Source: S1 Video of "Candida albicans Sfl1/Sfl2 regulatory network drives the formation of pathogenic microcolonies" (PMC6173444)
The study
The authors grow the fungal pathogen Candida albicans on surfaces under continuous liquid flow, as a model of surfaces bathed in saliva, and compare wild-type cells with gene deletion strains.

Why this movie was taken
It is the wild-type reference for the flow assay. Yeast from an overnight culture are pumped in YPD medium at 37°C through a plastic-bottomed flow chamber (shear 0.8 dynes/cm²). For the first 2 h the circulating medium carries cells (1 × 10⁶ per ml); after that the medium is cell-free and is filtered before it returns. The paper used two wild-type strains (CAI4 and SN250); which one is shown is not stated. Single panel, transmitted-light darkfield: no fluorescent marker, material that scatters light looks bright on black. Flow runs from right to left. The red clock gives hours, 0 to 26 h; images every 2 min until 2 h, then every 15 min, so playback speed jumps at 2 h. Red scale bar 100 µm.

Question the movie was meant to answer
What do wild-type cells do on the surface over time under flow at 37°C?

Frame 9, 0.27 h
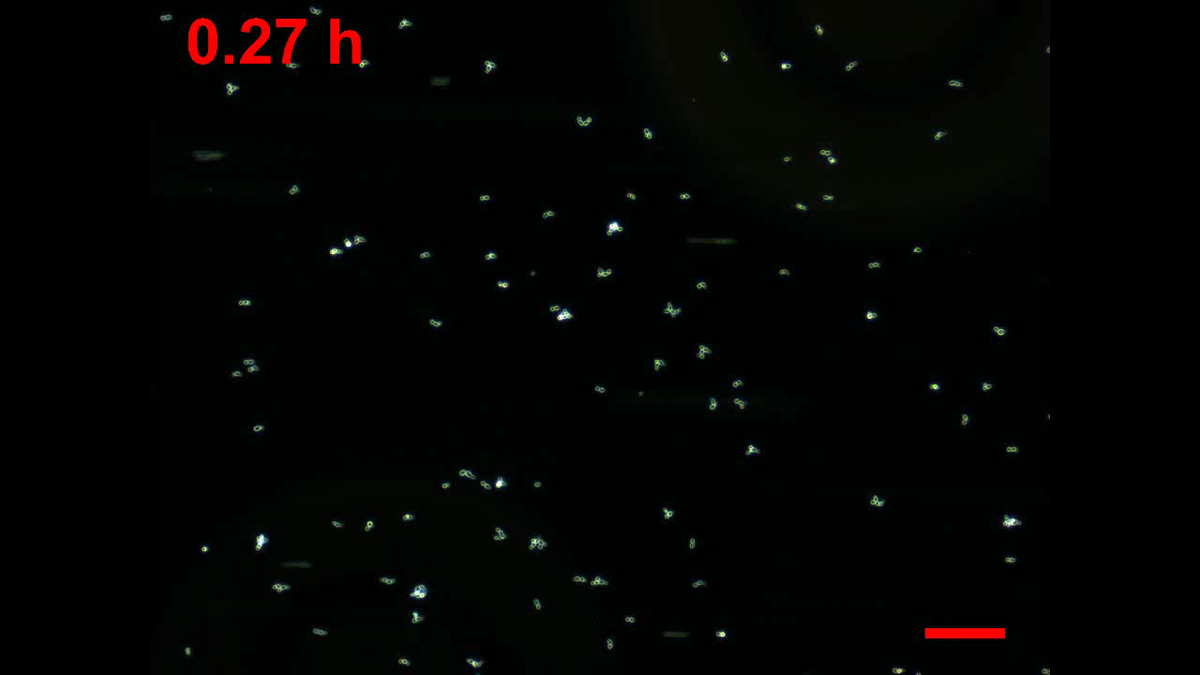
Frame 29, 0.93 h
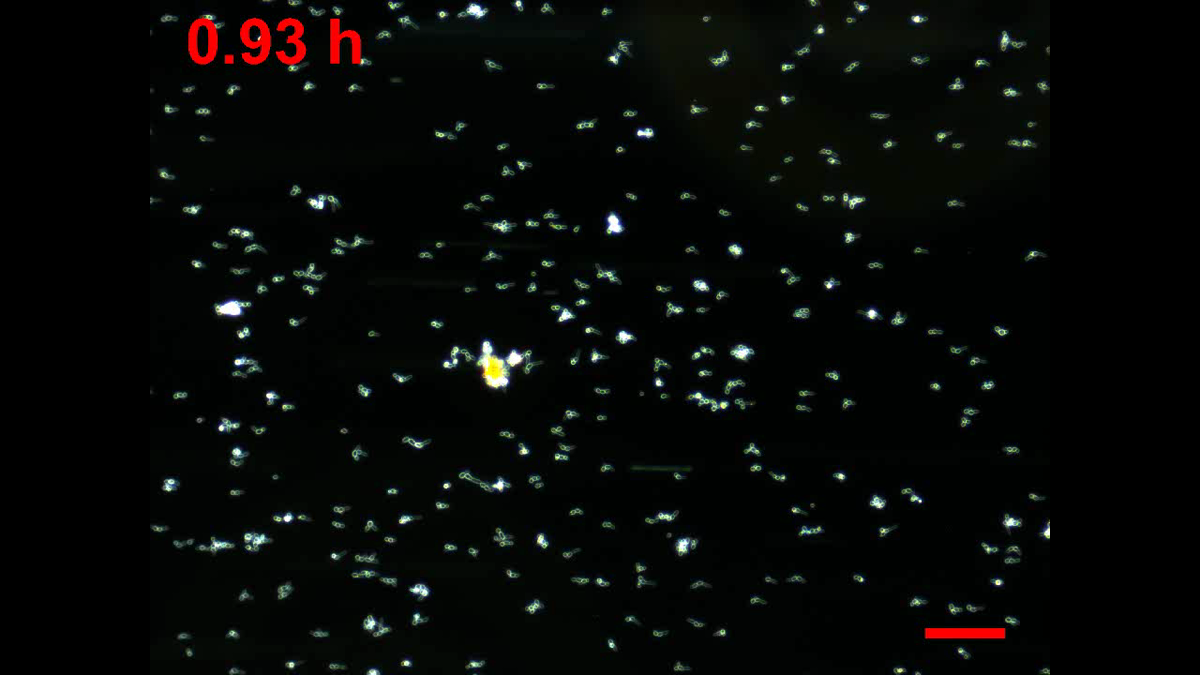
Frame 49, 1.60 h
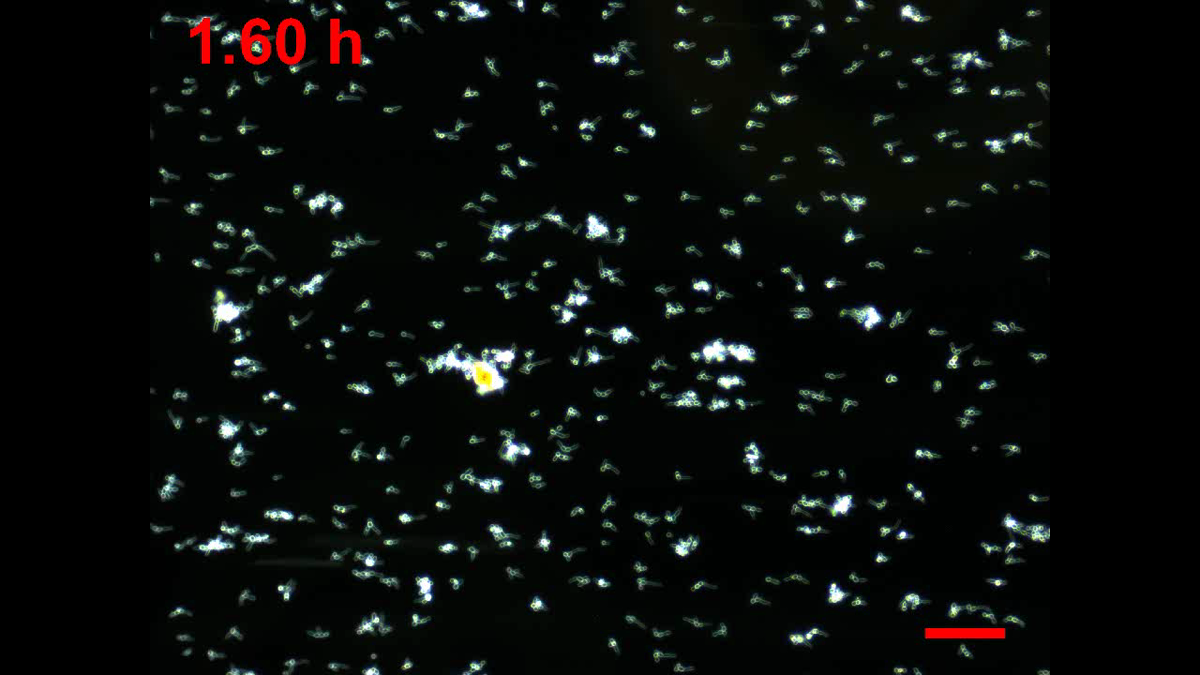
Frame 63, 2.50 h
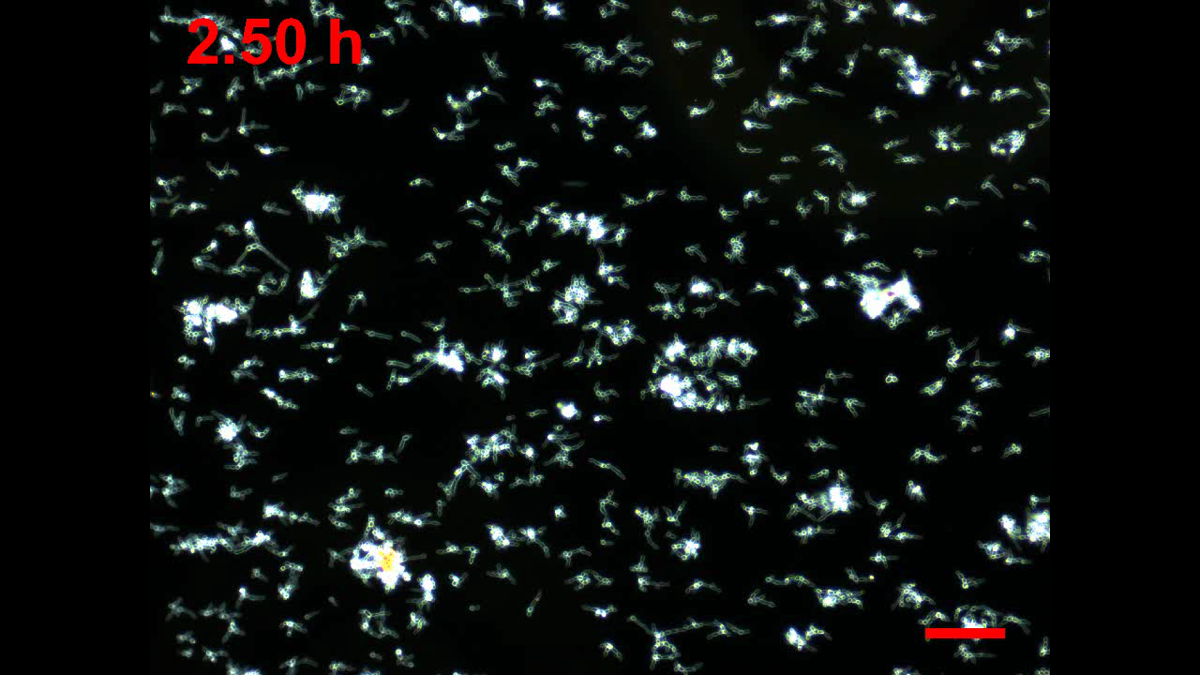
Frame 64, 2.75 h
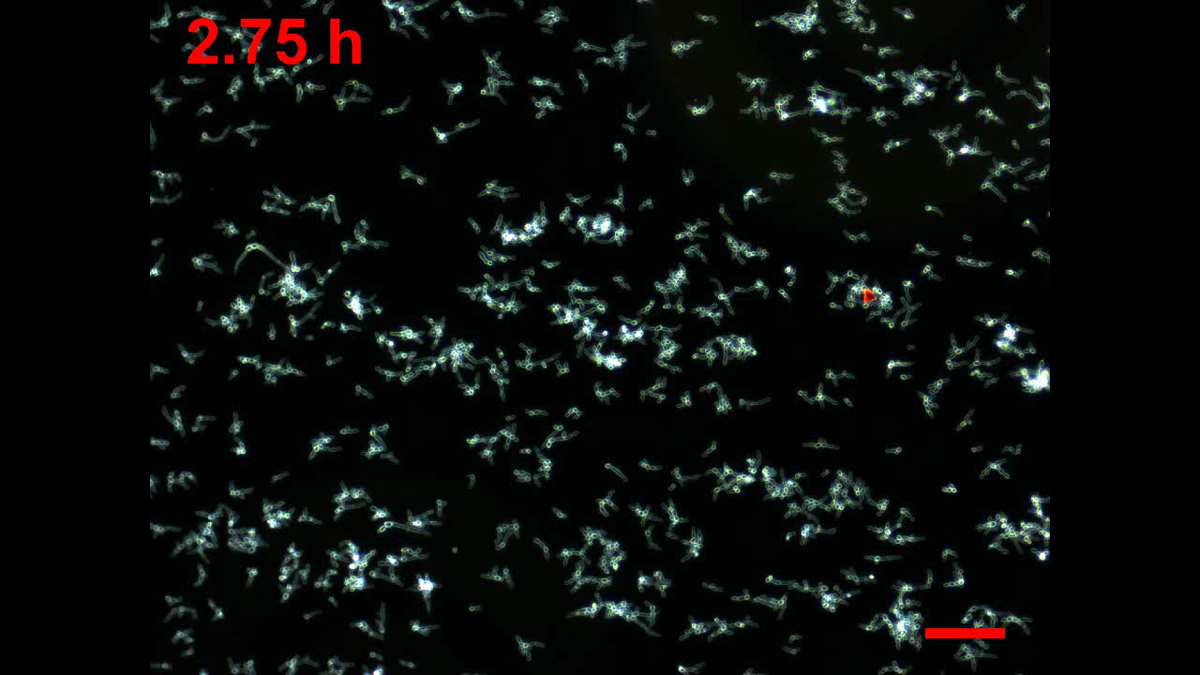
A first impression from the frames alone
The left colony can be traced to one doublet captured before 0.43 h, already an early, long germinator. Seen: a doublet absent at 0.27 h sits at the later colony centre by 0.43 h. It extends a tube across the flow by about 0.87 h, and at 1.60 h that tube is clearly longer than most isolated neighbours' (roughly 30–40 µm). The same site carries the two-armed filament at 2.75 h and the colony that tears off at 20.50 h. The notes traced it back only to 2.75 h. Inference: colony fate may be partly set in the first hour by germination timing or hyphal commitment, and the early leader was later lost as bulk, so fast founding need not mean lasting success.

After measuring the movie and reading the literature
One fast-growing cell pair founded the left colony
A large wild-type Candida colony can be traced frame by frame to one cell pair that landed at 0.33 h and soon had one of the longest germ tubes in view, but across the field an early long tube did not reliably predict which cells lasted.

The deciding test for the first reader's inference, that early tube length predicts colony survival in wild type, came out mostly against it. The observation itself holds, for one founder in one movie.

The site of the later left colony is empty through frame 10; at frame 11 (0.33 h) a doublet settles there. It keeps its place through the abrupt field-wide turnover at 2.50-2.75 h and becomes the apex of the two-armed filament and then the dense colony. A permissive patch tracker agrees, carrying it from 1.27 h to 12.75 h, 1 of 225 objects. The bulk shifted by 18.5 h and was lost between 20.25 and 20.50 h.

It was a long germinator, with a correction. Its tube was ordinary at 0.57 h (rank 52 of 127) and rose to 18 of 185 at 0.93 h and 3 of 219 at 1.60 h (25 µm, median 11 µm). It stands out by elongating faster more than by sprouting first, and the tube runs obliquely upstream, not across the flow.

Of 13 wild-type colony sites examined, a founder could be followed in 4; three of those were in about the top tenth for tube length by 1.9 h, the fourth was not. Long oblique filaments are also the easiest to trace. Across the field, length at 1.27 h did not separate cells kept to 2.75 h from cells lost; two later time points gave p near 0.03, uncorrected, and length at 1.90 h gave nothing positive. By eye, 3 of 24 longest-tubed and 1 of 24 others remained at 7.75 h (p = 0.61). One comparable long germinator vanished.

The sparse Δsfl1 movie gives the best support: 3 of 3 thin-tubed cells persisted and branched, against 3 of 30 tubeless (p = 0.004; by eye, not blind). Adding three thick elongated objects weakens this to 3 of 6. The three tubeless survivors filamented later, so early sprouting is not required. Δrob1, viewed but not measured, has long tubes across the field at 2 h and loses most growth by 11 h, so they are not sufficient.

The paper already says each microcolony originates from one mother cell and arrows it from 6 h. Hyphal growth is known to lower detachment in this flow system, and germinated cells adhere with more force. What is new is the first hours of one founder. The cause is untested: no reporter, no adhesion measurement, no replicate wild-type field.

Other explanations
1. Chance and hindsight: among more than 200 objects some retained cell will be a long germinator, and a long oblique filament is the easiest to back-trace (4 of 13 sites traceable). For: mostly null WT tests. Against: 3 of 4 traced founders in the upper tail; Δsfl1 contrast. About 0.4.
2. Pre-germination in the recirculating warm medium, so that tube length reflects time in medium. Against: this doublet landed without a visible tube and elongated in place. About 0.1 as main cause.
3. Local protection or clump collapse. A neighbour touches the founder from about 1.4 h and clumps rest on its arm at 2.75-3.25 h, but they leave and the founder stays. Not tested separately; about 0.15 as a contributor.
4. Founder replaced at 2.50-2.75 h: contradicted by the same doublet in place. Below 0.05.
5. Imaging or editing artefact: no duplicate frames. Below 0.02.

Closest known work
NEAREST: PMC6173444 (source, passages and figures opened): same one-mother-cell origin of a flow microcolony, arrowed from 6 h. Left as new: only the 0.33-6 h history and tube ranking of one founder, and a mostly null population test.
- PMC6707306 (opened by keyword): same flow system; hyperfilamentous strains reach 10-fold higher biomass through lower detachment, so hyphal morphogenesis matters for staying attached. Differs: strain-level bulk rates, WT figure at 23°C.
- PMC5715965 (opened by keyword): detachment rate is the main predictor of biomass under flow. Differs: bulk measurements.
- PMC7595616 (opened by keyword): germinated cells show up to 56.8-fold higher adhesion force than yeast, yet 60-min germinated cells showed no clear difference in adhesion frequency under flow. Differs: initial adhesion, no colony fate.
- PMC2647545 (opened by keyword): en masse detachment of an early biofilm under flow. Differs: 1-3 h biofilm on silicone tubing, not one old colony.
- PMC12421812 (abstract opening only): enlarged Goliath cells pioneer biofilm formation. Differs: zinc restriction.

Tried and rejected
- Whole-object skeleton length as tube length: contaminated by touching neighbours; replaced by distance from bright yeast bodies, which is itself unreliable in clumps (hook and (293,320) ranks jump between frames and thresholds).
- Tracker survival as a measure of founding: rejected; chance NCC is high and several long survivors were short, non-founding objects. It also lost the upper-left founder at frame 88 and the hook at frame 81, although both are visible later.
- WT by-eye scoring: null (3/24 vs 1/24). The left founder fell just outside the area limit; adding it gives p = 0.35.
- Tube length as a between-strain predictor: Δrob1 has long slender tubes across the field at 1.8-2.0 h, yet most biomass is gone between 7.25 and 11 h (viewed, not measured).
- Founder replacement at 2.50-2.75 h: rejected.

